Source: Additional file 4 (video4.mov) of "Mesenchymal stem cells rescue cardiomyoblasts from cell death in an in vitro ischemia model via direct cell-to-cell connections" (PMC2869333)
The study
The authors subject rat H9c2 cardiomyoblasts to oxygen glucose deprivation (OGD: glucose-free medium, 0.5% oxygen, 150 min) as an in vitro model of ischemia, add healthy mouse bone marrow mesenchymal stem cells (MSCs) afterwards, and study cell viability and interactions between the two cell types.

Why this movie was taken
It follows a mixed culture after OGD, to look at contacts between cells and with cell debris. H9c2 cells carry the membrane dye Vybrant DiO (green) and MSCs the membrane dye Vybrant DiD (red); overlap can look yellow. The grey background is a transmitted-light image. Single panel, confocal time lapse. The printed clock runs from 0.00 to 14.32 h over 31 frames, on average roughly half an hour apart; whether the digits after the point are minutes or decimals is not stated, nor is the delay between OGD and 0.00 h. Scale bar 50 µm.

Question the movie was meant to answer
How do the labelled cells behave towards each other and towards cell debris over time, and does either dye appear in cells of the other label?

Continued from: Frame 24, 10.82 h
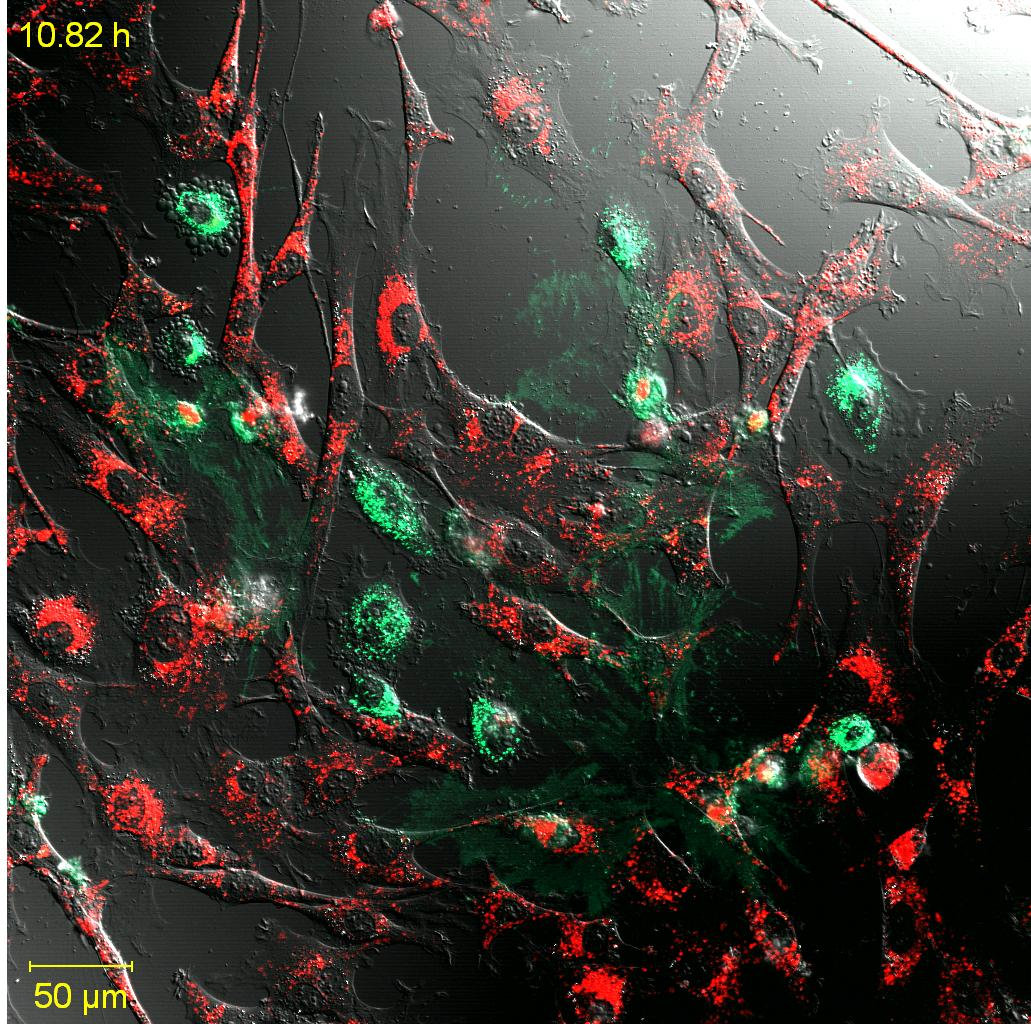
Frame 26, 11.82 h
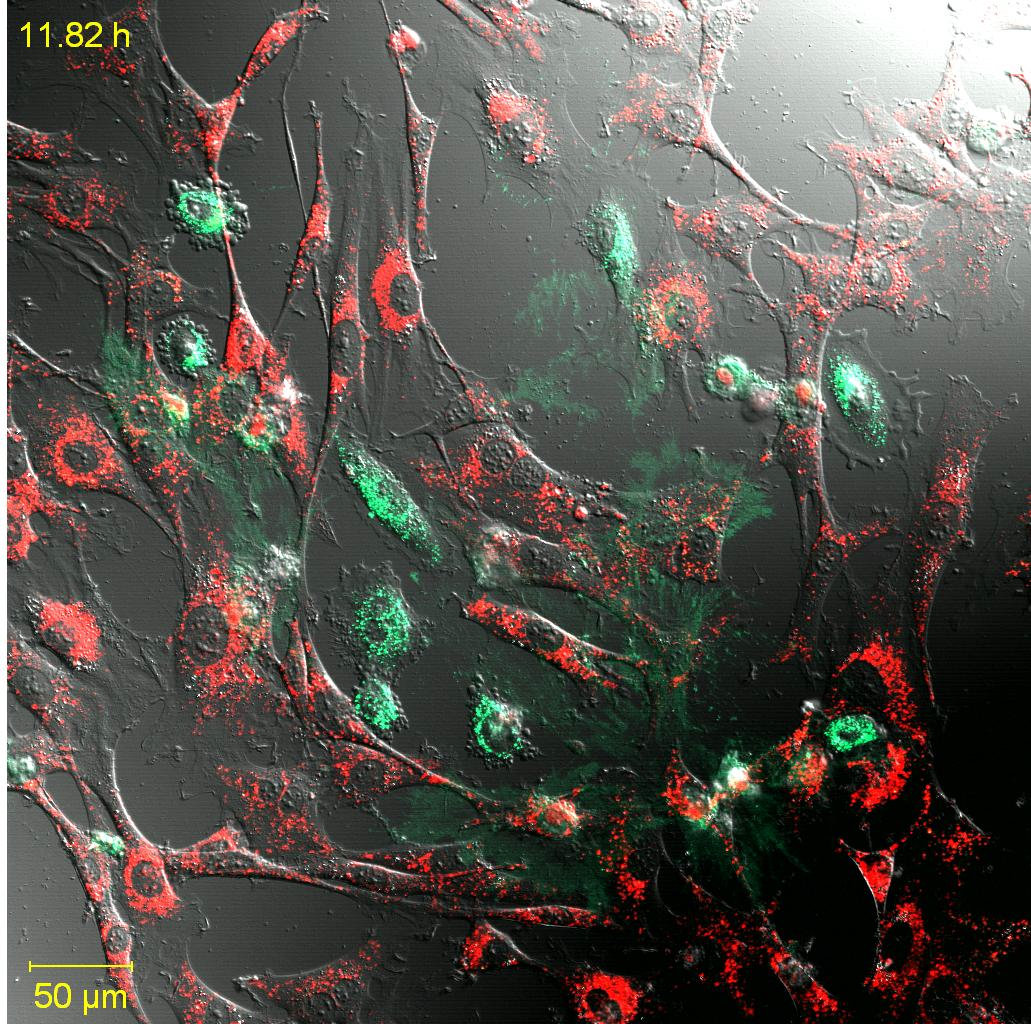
MSCs pull a whole remnant off its site. The upper-central DiO body and its DiD-bearing partner move about 40 µm toward a neighbouring MSC column, most of it by 11.32 h, while the DiO sheet stays behind. Probably the body's remaining adhesions gave way to MSC traction, whereas the sheet is still held by its matrix contacts.

In the upper-left group, MSCs advance over another DiO sheet. Their nuclei now lie beside the bright cores, and mixed DiO and DiD puncta surround them as parts of the sheet fade. This fits scavenging of debris, as does similar DiO speckling in the MSC below the upper elongated H9c2 cell, but superposition remains possible.

The DiD-filled sphere beside the rounded DiO cell had spread by 11.32 h into a flat MSC with perinuclear DiD, confirming that it was a separate, living MSC. The two parted DiO masses persist with ruffled margins, still linked by a pale bridge without DiO, and the other spread H9c2 cells show no clear DiD uptake.

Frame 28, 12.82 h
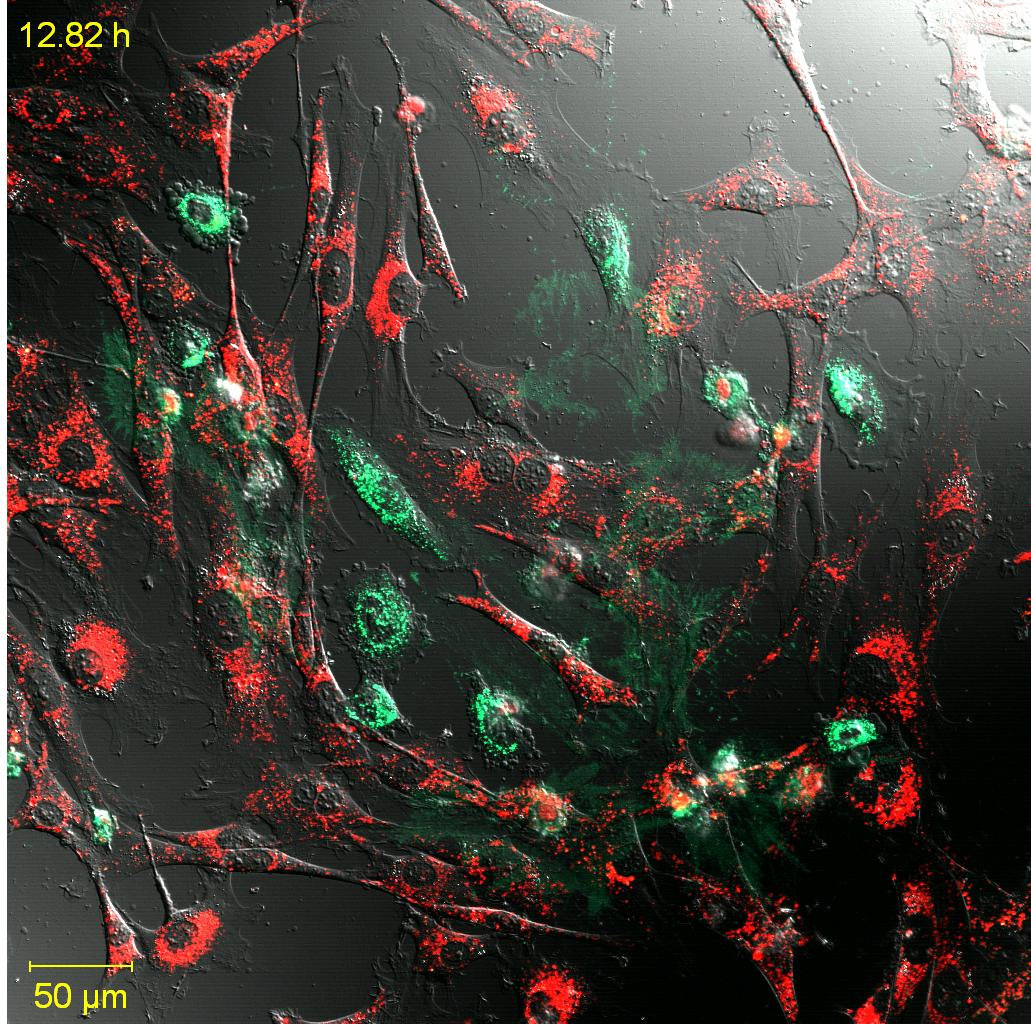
MSCs now gather a previously anchored DiO sheet. In the centre, the sheet's broad fringe narrows by 12.32 h and becomes a ragged band of mixed DiO and DiD patches along an MSC. This band runs to the small DiD-bearing body beside the upper-central remnant, which has been drawn about 20 µm toward it while the remnant barely moves. The MSC has probably stripped the fringe from its matrix contacts and put that body under tension, though some material may be internalized.

The MSC below the upper elongated H9c2 cell keeps mixed puncta around its nucleus as it reshapes, strengthening the case for uptake over passing superposition.

Contact with debris is not permanent: at the lower left, an MSC crawls more than 30 µm away from a DiO fragment, trailing a thin tail while the fragment stays behind. The two DiO masses remain distinct, the lower one smoother against its MSC. Most intact H9c2 cells show no clear DiD; the lower-central one still carries its piece of debris at one edge.

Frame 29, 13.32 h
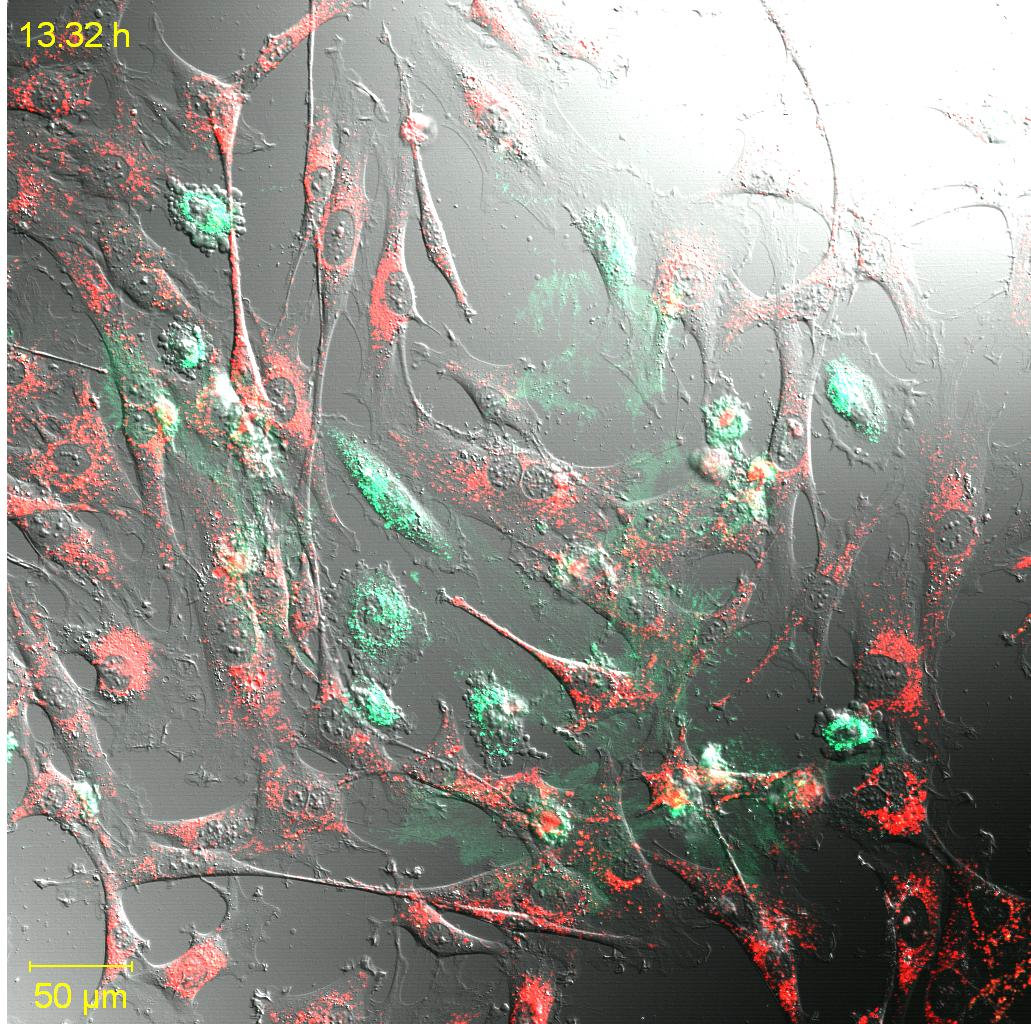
MSC traction now gathers the whole upper-central debris group. The remnant that barely moved before has shifted about 15 µm toward the MSC band, its DiD-bearing neighbours have moved about 20 µm, and the band's DiO has packed into a denser clump beside them. Contracting MSCs probably pull these pieces as one adhesive mass.

At the lower left, the DiO fragment abandoned by the crawling MSC now lies close beside another MSC's nucleus, having moved about 14 µm. This suggests that fresh adhesion recaptured it, although uptake is unproven. Near the lower remnants, an MSC advances against a DiO-edged core.

The MSC below the upper elongated H9c2 cell has shifted upward, leaving overlap concentrated at its lower edge near a drawn-out DiO strand. This weakens my case for uptake and favours attached sheet, though brighter transmitted light hides faint puncta.

The rounded DiO cell shows a clear rim of blebs, consistent with cortical stress or dying, yet retains its granules. Intact H9c2 cells gain no clear DiD.

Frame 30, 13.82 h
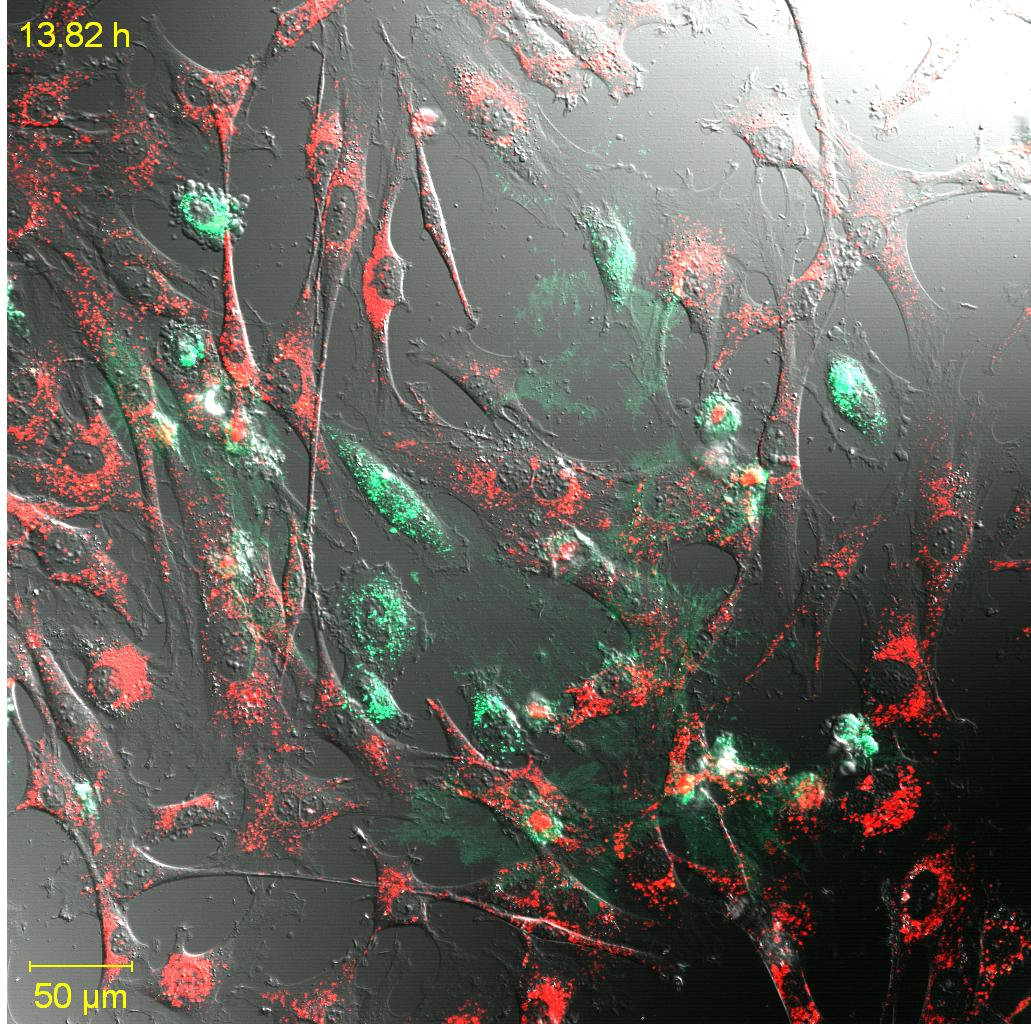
The debris on the lower-central H9c2 cell comes off again. The small raised body at that cell's edge has moved about 13 µm, to just outside it, and shows a red-channel core with a DiO shell, like the remnant that MSCs brought there at 5.32 h. It sits at the tip of a neighbouring MSC process, while the H9c2 cell keeps granular DiO without a clear patch. The MSC probably pulled it off, so more than eight hours of contact left no lasting DiD in this cell; I cannot exclude that a different piece of debris arrived.

That MSC had a slender process over 70 µm long that has now disappeared, and its body has reoriented. Its adhesions at the far end probably released, letting actomyosin retract the process.

The rounded DiO cell right of the lower clump deteriorates. Its DiO ring, stable until 13.32 h, breaks into an irregular, lumpy mass with fewer distinct blebs, as expected in late apoptosis or secondary necrosis, although rupture itself is not visible.

The upper-central debris group largely holds its position, and the other intact H9c2 cells show no clear DiD.

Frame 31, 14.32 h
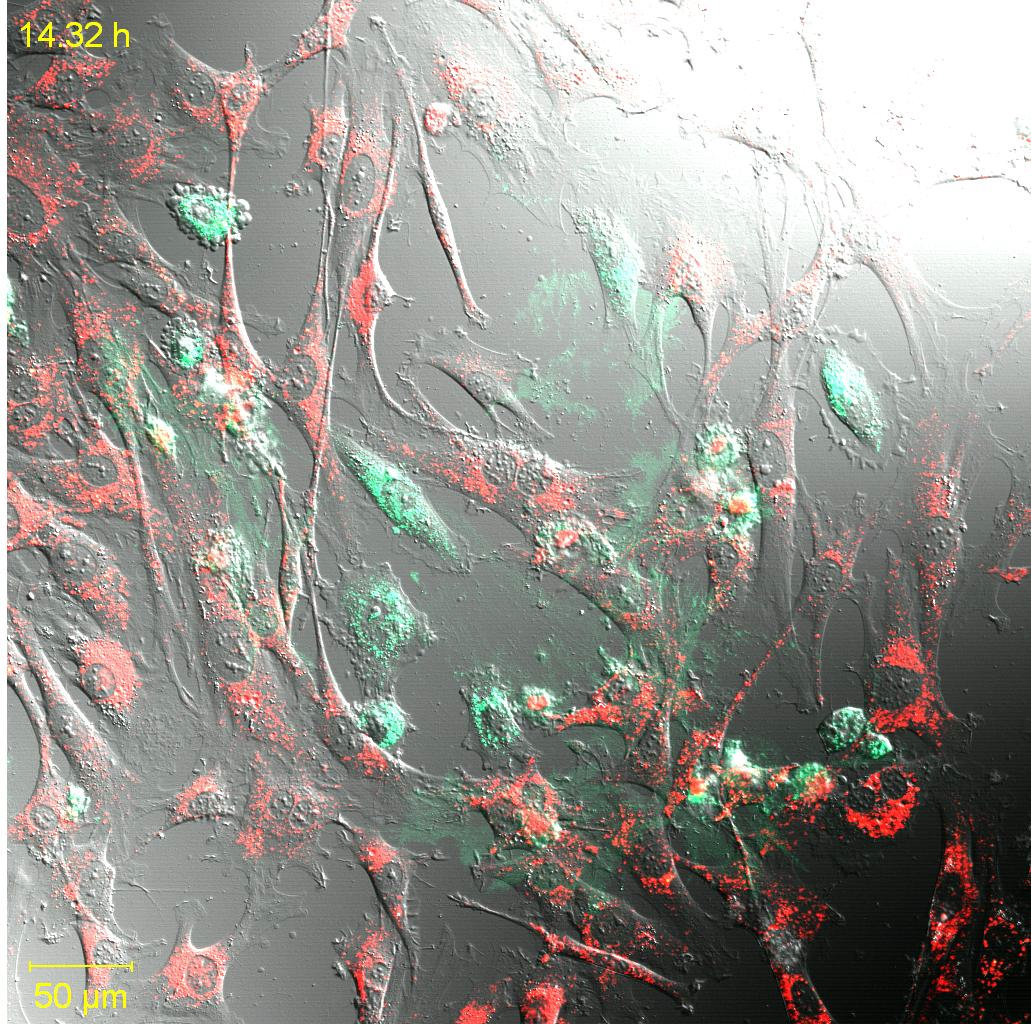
The dying rounded H9c2 cell right of the lower clump resolves from a lumpy mass into two compact, adjoining DiO bodies with few blebs. This resembles fragmentation into apoptotic bodies, so I now favour apoptosis over secondary necrosis. The adjacent MSC keeps its DiD to itself, with no uptake evident.

MSC traction continues: the upper-central remnant and its DiD-bearing partners move another 15 µm or so together toward the central MSCs, and fringe DiO packs around one core. An MSC process that ended short of the lower clump now links with an MSC there through a beaded DiD strand, probably by protrusion and contact. At the lower left, a long MSC link is lost and its cells reorient, so such contacts remain transient.

The lower of the two separated DiO masses rounds up and moves farther away. Intact H9c2 cells still show no clear DiD; MSC–debris overlap remains compatible with adhesion or uptake.

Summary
OGD leaves two H9c2 populations: spread survivors with perinuclear DiO granules, and probable dead remnants, seen as compact bodies on faint DiO sheets (0.00 h). Healthy MSCs crawl, divide and pull among them. Several round up from 0.82 h and split by 1.32–1.82 h, with further divisions around 4.3, 6.3 and 7.3 h, so debris contact does not stop proliferation. One product of the 4.3 h division respreads with two nuclei in one outline. Rounding is not always mitosis or death: one MSC is round from 2.82 to 8.82 h and probably respreads.

MSCs adhere to remains, and actomyosin contraction probably drags them. They move DiO bodies tens of micrometres (from 2.32 h), pack cores into clumps (5.82 h), pull a remnant off its sheet (11.32–11.82 h), then gather sheet fringe and remnants together (12.82–14.32 h). Their long links, mostly to one another, are short-lived.

Injury continues in some H9c2 cells. One collapses by 4.82 h, and a rounded one, stable until 13.32 h, becomes two compact bodies by 14.32 h, probably by apoptosis. Others persist to the end.

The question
The movie answers partly. MSC behaviour toward debris is clear: MSCs touch, drag and cluster remains (4.82, 7.82, 10.82, 14.32 h). They also contact surviving H9c2 cells; one probable rounded MSC rests against a survivor for hours and then spreads beside it (11.32 h), without evident exchange.

Transfer into living H9c2 cells is not seen. Isolated survivors keep almost no red-channel signal. The candidate patch, on the lower-central cell from 5.32 h, was a red-cored remnant carried there by MSCs and probably removed by 13.82 h. A crossing MSC gave another survivor overlap from 6.82 h that was gone by 9.82 h.

The dying cell differs: the collapsed H9c2 cell has no red-channel signal until 6.82 h, then gains it over about half its area by 10.82 h. MSC material, dye uptake or superposition could explain this, as for the cores at 0.00 h. DiO lies over MSCs near debris, especially from 11.82 h, but does not increase in MSC areas away from remains. Uptake is plausible, since bone marrow stromal cells engulf apoptotic targets in other work (PMC10349065), but engulfment cannot be proved without depth. In another MSC–cardiac cell co-culture, flow cytometry found extensive membrane-dye exchange by 20 h with little fusion (PMC4175751), so faint transfer below this movie's sensitivity remains possible.

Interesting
1. Remnants move as units while their sheets stay behind (11.82 h), then sheet fringe is gathered too (12.82 h). MSCs may clear ground mechanically, before or instead of phagocytosis. The movement is clear; its purpose is a guess. Test: inhibit myosin II or block integrins, and measure debris displacement beside uptake of pH-sensitive labelled debris.

2. One apparent H9c2 cell has two DiO masses that part (gap about 13 µm at 7.32 h), rejoin (8.82 h) and part again (10.82 h). Both surround a cleared oval. Two adjoining cells, or a binucleate cell slowly pulling apart, explain this better than fragmentation. Confidence in the reversible parting is high, in mechanism low. Test: nuclear and membrane reporters, with and without MSCs.

3. A dying H9c2 cell acquires a red-channel signal only after collapse, while touching MSCs. This suggests how the red-cored remnants arose; confidence is moderate that the gain is lasting, low on its source. Test: omit DiD, or add a dead-cell nuclear stain, and image in depth.

